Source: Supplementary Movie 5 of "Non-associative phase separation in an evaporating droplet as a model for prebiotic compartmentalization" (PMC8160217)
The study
The authors let small water droplets containing two neutral polymers, polyethylene glycol (PEG) and dextran, dry on clean glass. They film how the polymers and added nucleic acids are arranged as water is lost, and test whether nucleic acid reactions work in such droplets, as a model for early-Earth chemistry. There are no cells.

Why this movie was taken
It tests a cell-free transcription reaction in a drying droplet. A PEG/dextran solution (11 wt% PEG, 2 wt% dextran) was mixed 10:1:1 with a transcription mix (T7 RNA polymerase, nucleotides, DFHBI-1T dye) and Broccoli DNA template. Broccoli RNA made from the template binds the dye and the complex fluoresces green; neither polymer is described as labelled here. A 5 µl droplet was placed on glass at about 22 °C and 55-65% humidity. Left: bright field. Right: green fluorescence. Only part of the droplet is in view. Clocks read 00:00 to about 18:25 (apparently min:s). Scale bars 500 µm.

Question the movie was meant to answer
Does green signal from Broccoli RNA change as the droplet dries, and if so when and where?

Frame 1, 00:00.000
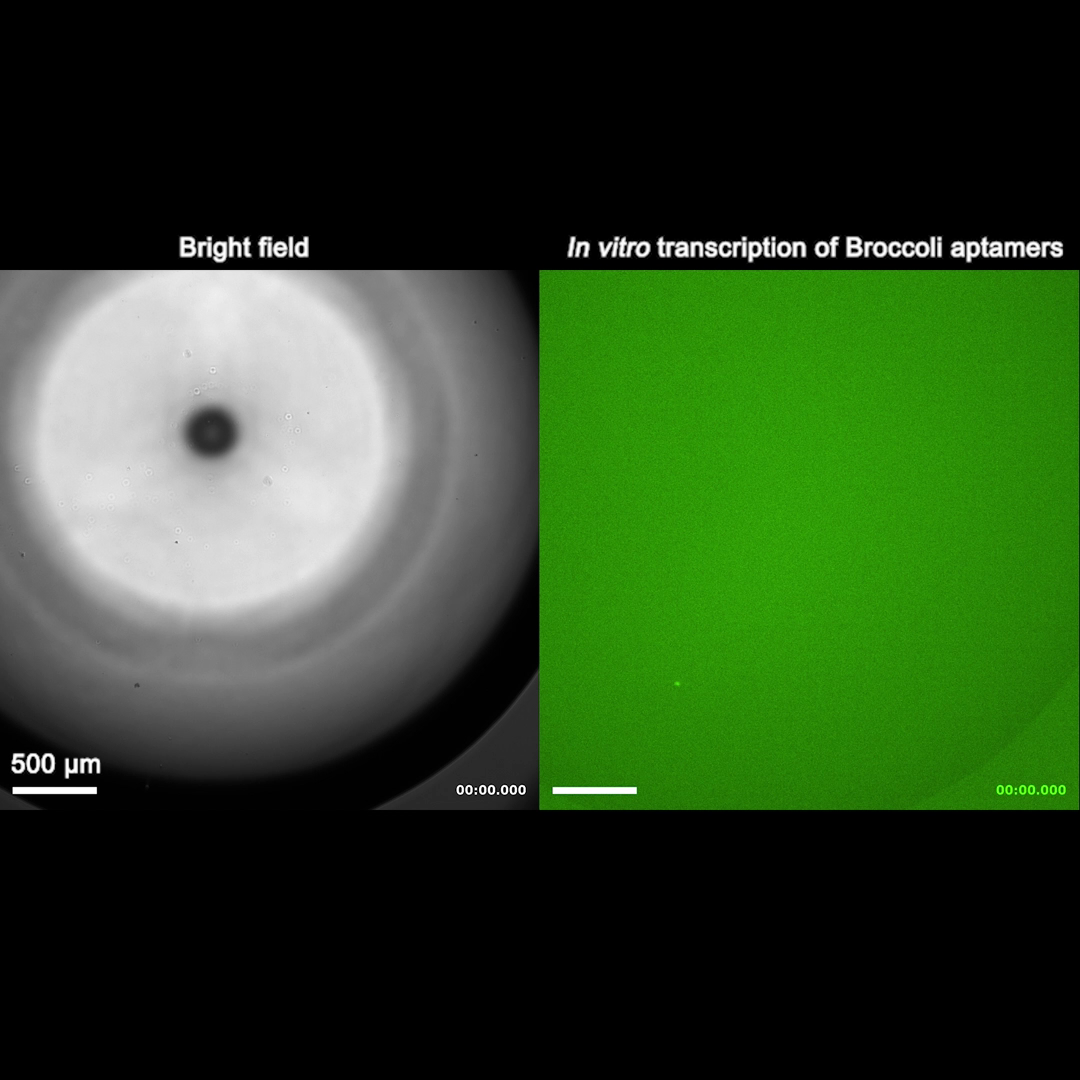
The system is a cell-free transcription reaction inside a drying polymer droplet. T7 RNA polymerase reads the Broccoli DNA template and joins nucleotides into RNA; the RNA folds into an aptamer that holds DFHBI-1T, which is almost dark when free and fluoresces when bound. Green signal therefore reports folded, dye-bound RNA rather than polymerase activity directly. After mixing, PEG is about 9 wt% and dextran about 1.7 wt%. Water loss, usually fastest at the thin contact line, should concentrate both until they demix. In other PEG/dextran systems, nucleic acids and many proteins favour the dextran-rich phase, so drying could gather template, enzyme and RNA there. The experiment asks whether RNA signal appears under these conditions, and whether a rise reflects new synthesis or just concentration.

At time zero the polymers appear still mixed: bright field shows a smooth liquid cap ending at a contact line, with no band of demixed droplets along it. The few small round bodies inside are probably debris or bubbles, and the concentric shading and dark central spot are probably the curved cap acting as a lens. Little Broccoli RNA is detectable, since fluorescence is nearly even and the bare glass beyond the edge is about as bright as the droplet, so most of this signal is probably background.

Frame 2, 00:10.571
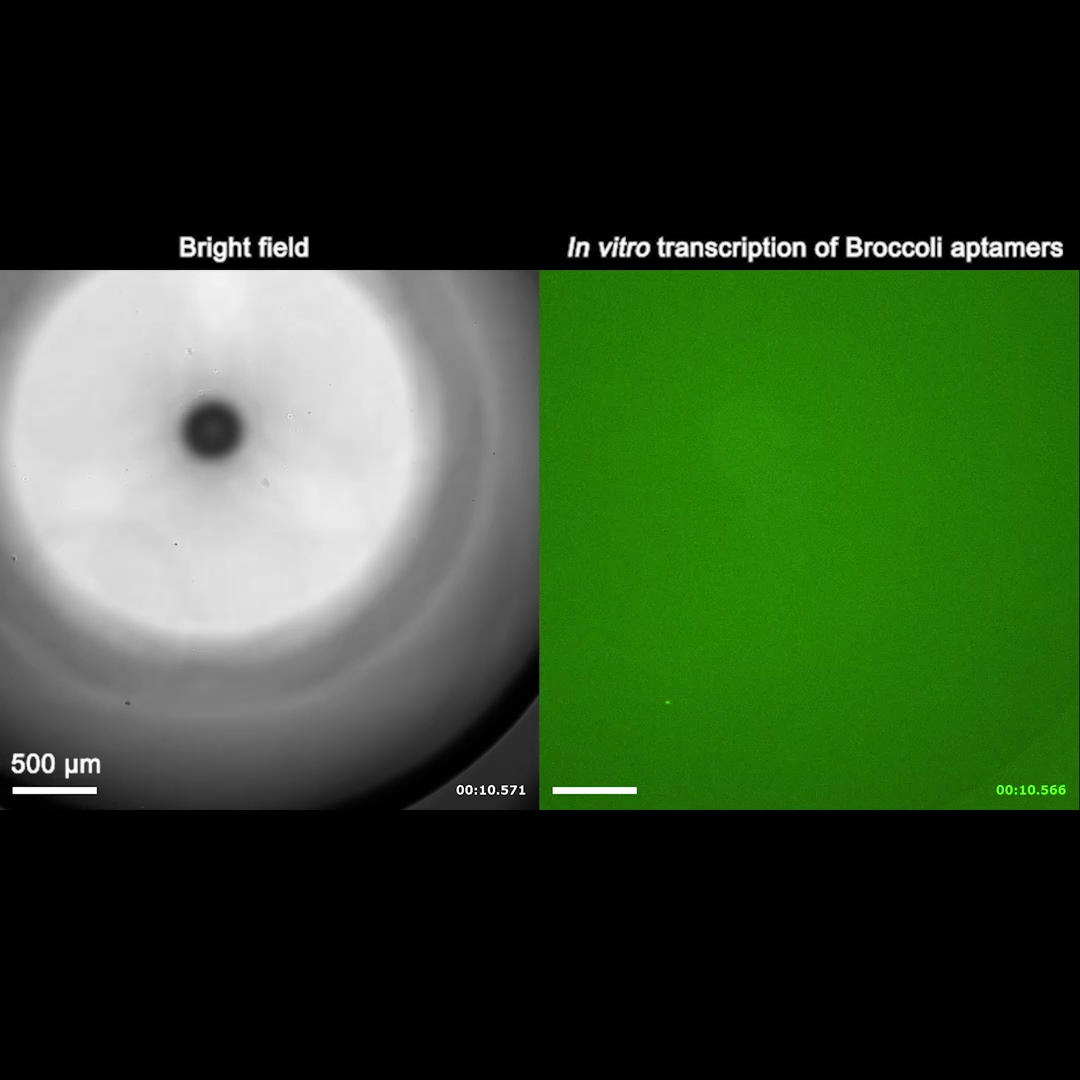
The droplet is still wetting the clean glass, and spreading rather than drying dominates these ten seconds. The contact line advances outward by roughly 80-100 µm, and suspended particles toward the rim are carried outward with the liquid while those near the centre hardly move. The cap is flattening too: the dark rim, where the steep edge refracts light away, narrows, and the bright centre widens, which supports reading the shading as a lens effect. A thinner, wider cap exposes more surface per volume, so it should lose water faster, particularly at the edge.

So little water can have left in this time that the polymers probably remain near their starting concentrations, and no demixed band appears. Broccoli RNA shows no detectable rise. Fluorescence dims slightly on the bare glass as well, so the dimming is probably a change in background rather than RNA loss. The lone fluorescent spot moves with a dark particle, so it is probably debris.

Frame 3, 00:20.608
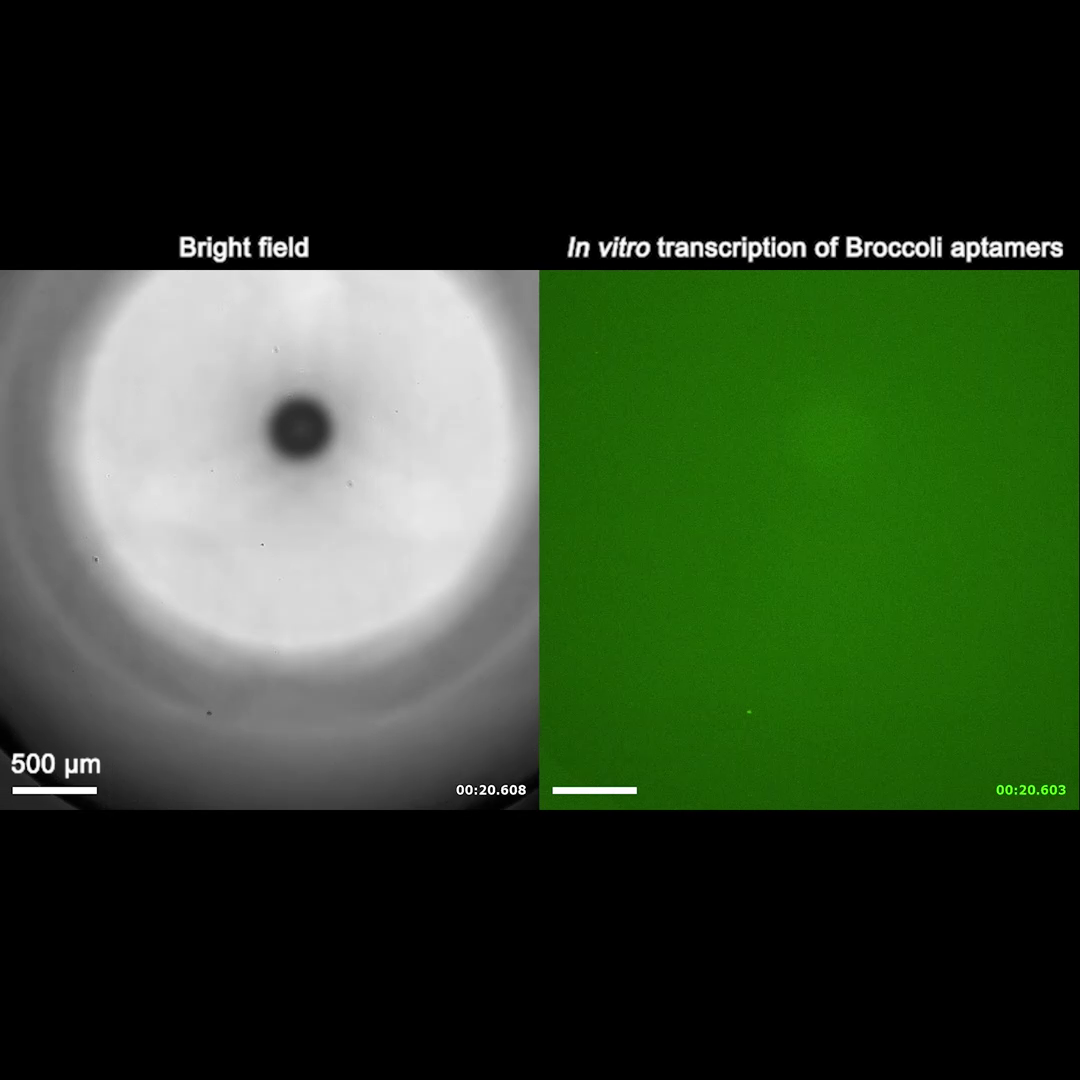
The droplet is still spreading over the glass, while the transcription reaction gives no clear sign of product. The view has been moved about 500 µm across the droplet, so the sideways jump is not flow. Measured from the droplet's centre, particles toward the rim still drift outward by roughly 40-70 µm, while those near the middle barely move. The evenly lit centre widens again, as expected if the cap keeps flattening. The polymers show no demixed droplets in the area in view, but most of the contact line, where demixing would probably start, now lies outside it.

Broccoli RNA still cannot be separated from background. Overall fluorescence dims further, perhaps through bleaching of background. A faint brighter patch sits at the droplet's centre and shifted with it, so it belongs to the droplet, but it is probably due to liquid depth or lensing there. RNA made at the centre cannot be excluded, though twenty seconds is very early for detectable transcript.

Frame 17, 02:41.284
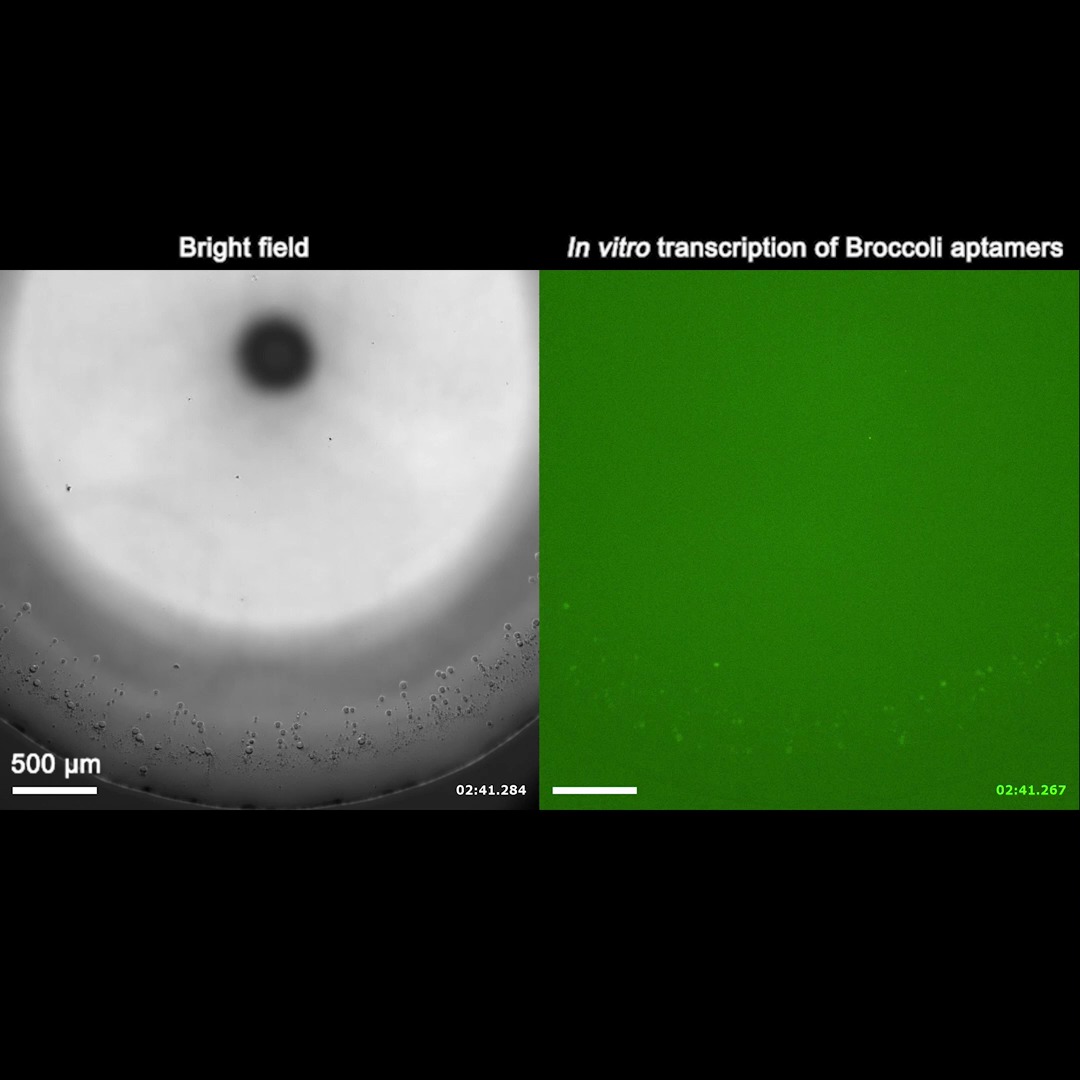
Water loss at the rim has now pushed the PEG/dextran mixture past its demixing point. The first small round bodies appear beside the contact line by about 0:40. They are probably dextran-rich: neither polymer is labelled here, but in the study's companion movie with labelled dextran, similar marginal drops carry dextran and DNA. By 2:41 they form a band roughly 200-600 µm inside the edge, and the largest, on its inner side, lead radial trails, suggesting inward travel with growth by merging. Surface-tension-driven (Marangoni) flow could drive this. Meanwhile, the old debris particle near the rim drifts outward by 100-150 µm, mostly in the first minute, so wetting has nearly stopped. The centre stays mixed.

Faint fluorescent spots are barely visible at 1:30 and clear by about 1:50, and many match individual drops, so signal follows demixing by roughly a minute. This could be the first detectable Broccoli RNA, but drops gathering earlier transcript or background-fluorescent dye could look the same, and the first drops may simply be too small to detect, so new synthesis is not shown. The field-wide brightening from about 0:50 includes bare glass and reverses by 2:21, so it is not RNA. The central patch fades, which weakens the case for RNA there.

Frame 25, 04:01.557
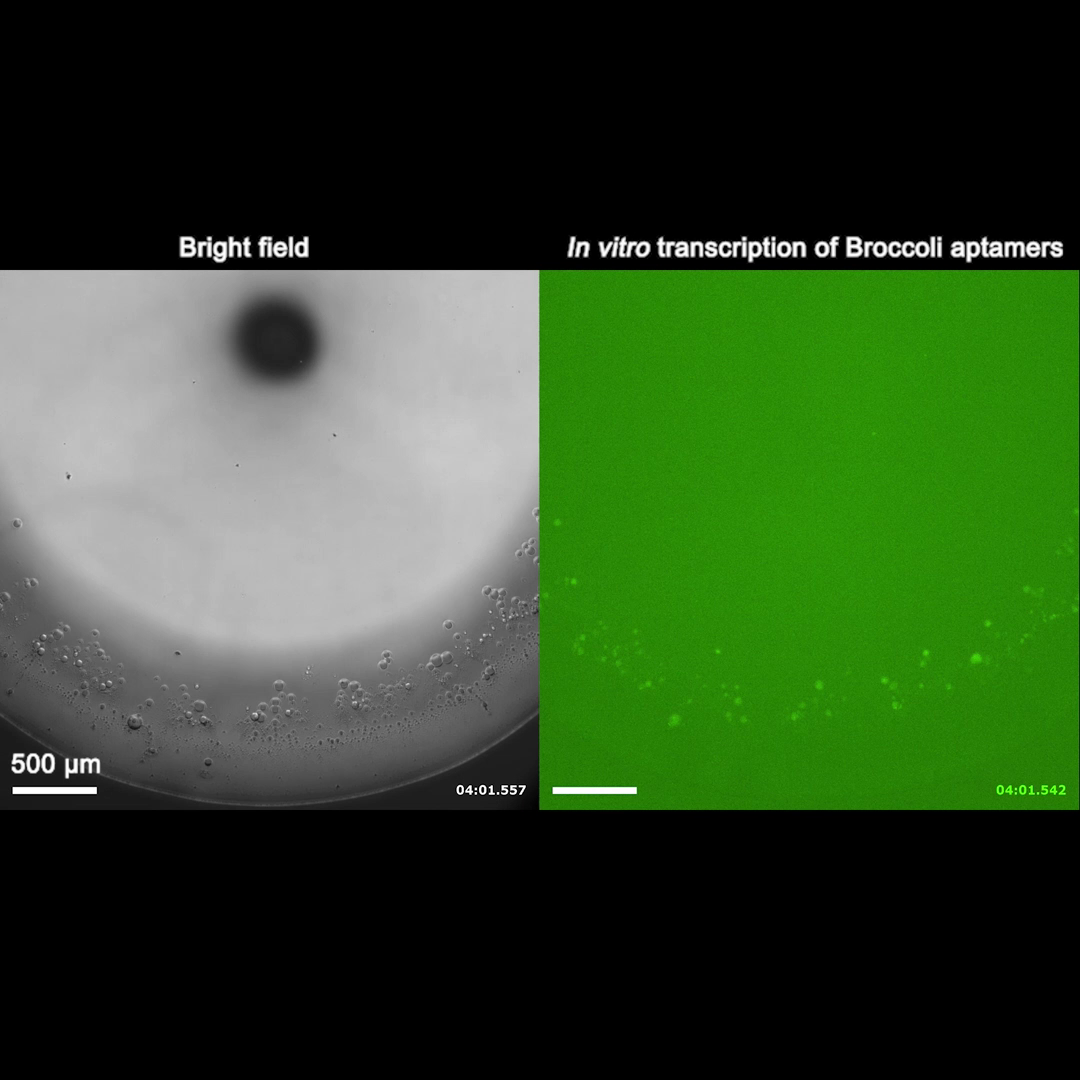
The drying rim keeps feeding demixed drops into the droplet, and those already present coarsen as they travel inward. After correcting for a small shift of the view, the leading drops have moved roughly 80-170 µm toward the centre, and the largest are now about 80-100 µm across, in fewer clusters, as expected if neighbours fuse. A line of fine drops lies behind them nearer the contact line, so new ones are probably still separating there. The old debris particle near the rim stays put, perhaps stuck to the glass, while drops pass inward, which fits surface-tension-driven flow. The centre remains mixed.

Green signal now stands out more clearly, and the brightest spots coincide with large drops, supporting retention of Broccoli RNA or dye in the probably dextran-rich phase. Brightness differs between drops. Transcription may contribute, but fusion also makes drops deeper, which alone would brighten them. The field-wide rise around 03:00 also affects bare glass, so it is not RNA.

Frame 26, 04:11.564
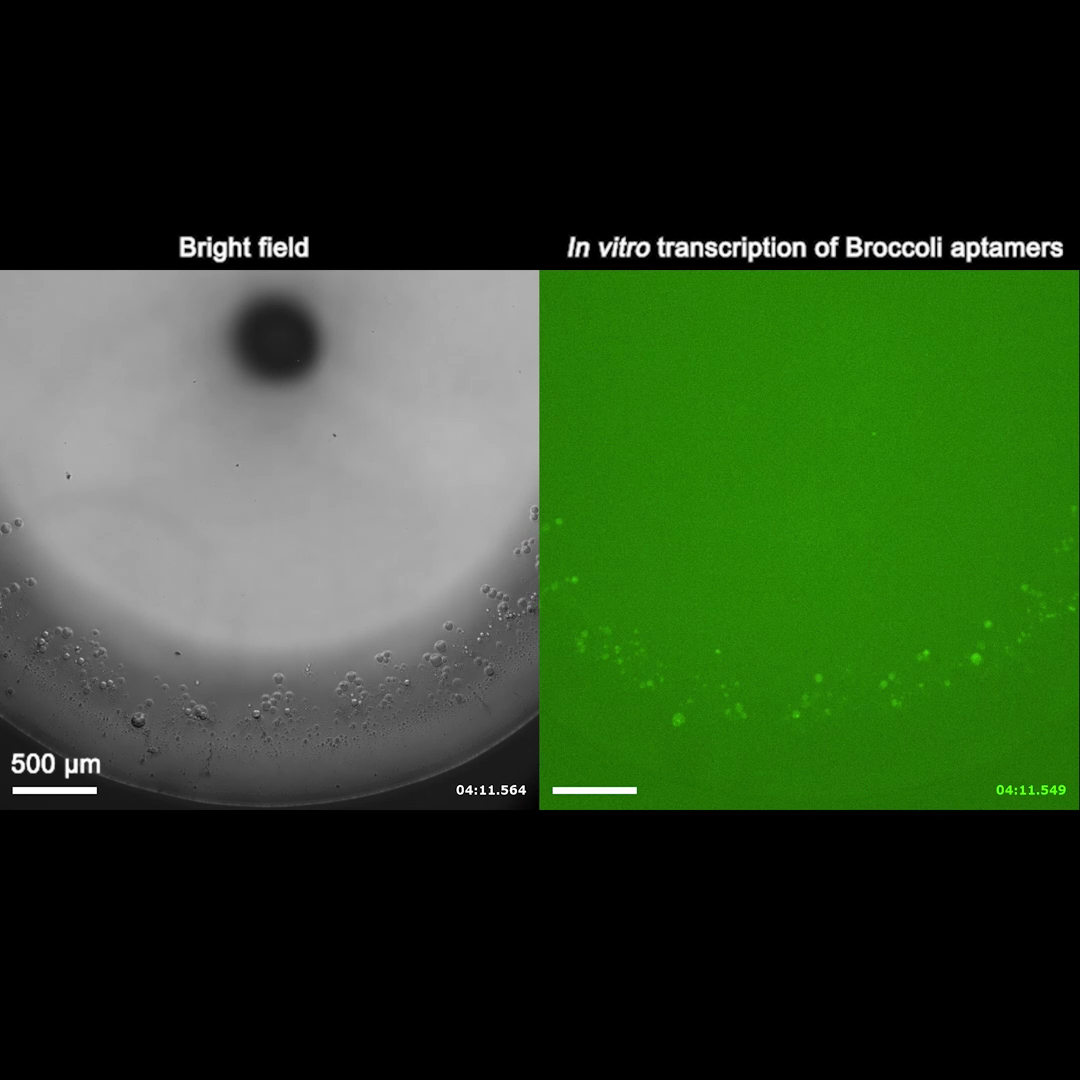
The demixed drops keep creeping inward and crowding together, with no new stage in these ten seconds. Several leading drops shift by roughly 10-40 µm, similar to or slightly faster than their earlier pace, and some clusters tighten, though no fusion can be followed with certainty. Fine drops persist between these clusters and the contact line. Particles in the centre and the debris near the rim stay put, so motion is confined to the drying margin, where the probable surface-tension-driven flow acts. The centre remains mixed.

Green signal travels with its drops: the spot in one of the largest shifts alongside it by about 20 µm. This supports Broccoli RNA or dye being held inside the probably dextran-rich phase. Spot brightness shows no clear rise above background, so this interval adds no evidence of new transcription; ten seconds is short for detectable product.

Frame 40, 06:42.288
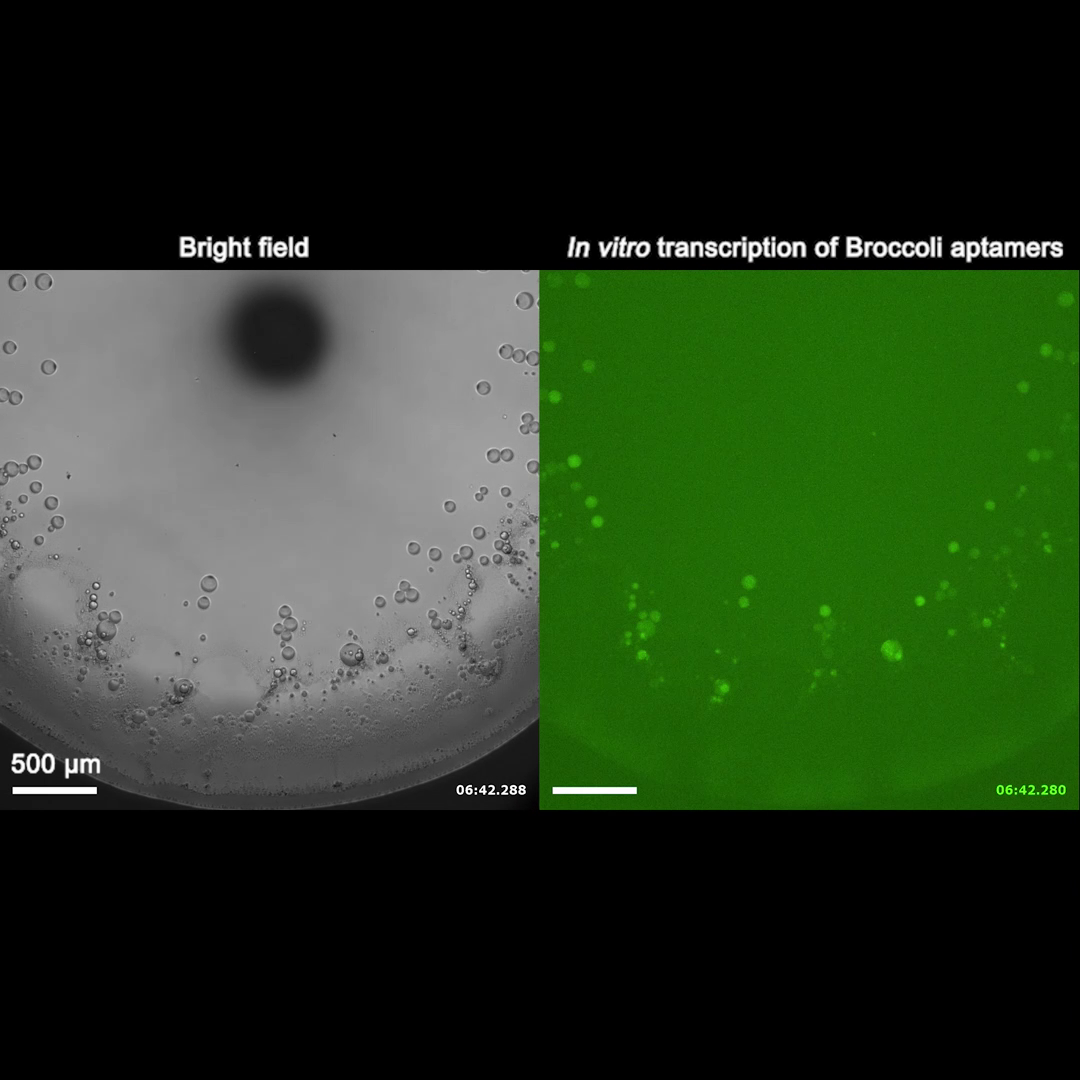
The drying margin now moves its demixed drops deep into the droplet, and the margin itself becomes uneven. Leading drops travel roughly 400-900 µm inward. The fastest, about 100 µm wide, covers about 650 µm between 05:12 and 05:52, then only about 140 µm by 06:22, and nearly stalls. They pass debris that stays put, which supports flow or interfacial forces acting on the drops. From about 05:50, smooth lobes appear at the inner margin, with drops and fine material crowded in radial rows between them. This could be Marangoni convection breaking into cells, or one polymer-rich phase fingering into another; bright field alone cannot decide. Drops keep coarsening to about 100-140 µm, some with smaller bodies on or inside them, and the centre stays mixed.

Green signal stays with the drops and contrasts more strongly, partly because background dims everywhere, including bare glass, and partly because drops are larger: drops of equal size are about as bright above their surroundings as at 04:00. Similar-sized drops still differ from one another, so Broccoli RNA or dye content, or focus, probably varies. A diffuse band beside the contact line also becomes slightly brighter than bare glass, perhaps RNA or free dye concentrated there. New transcription is possible but not separable from partitioning and concentration.

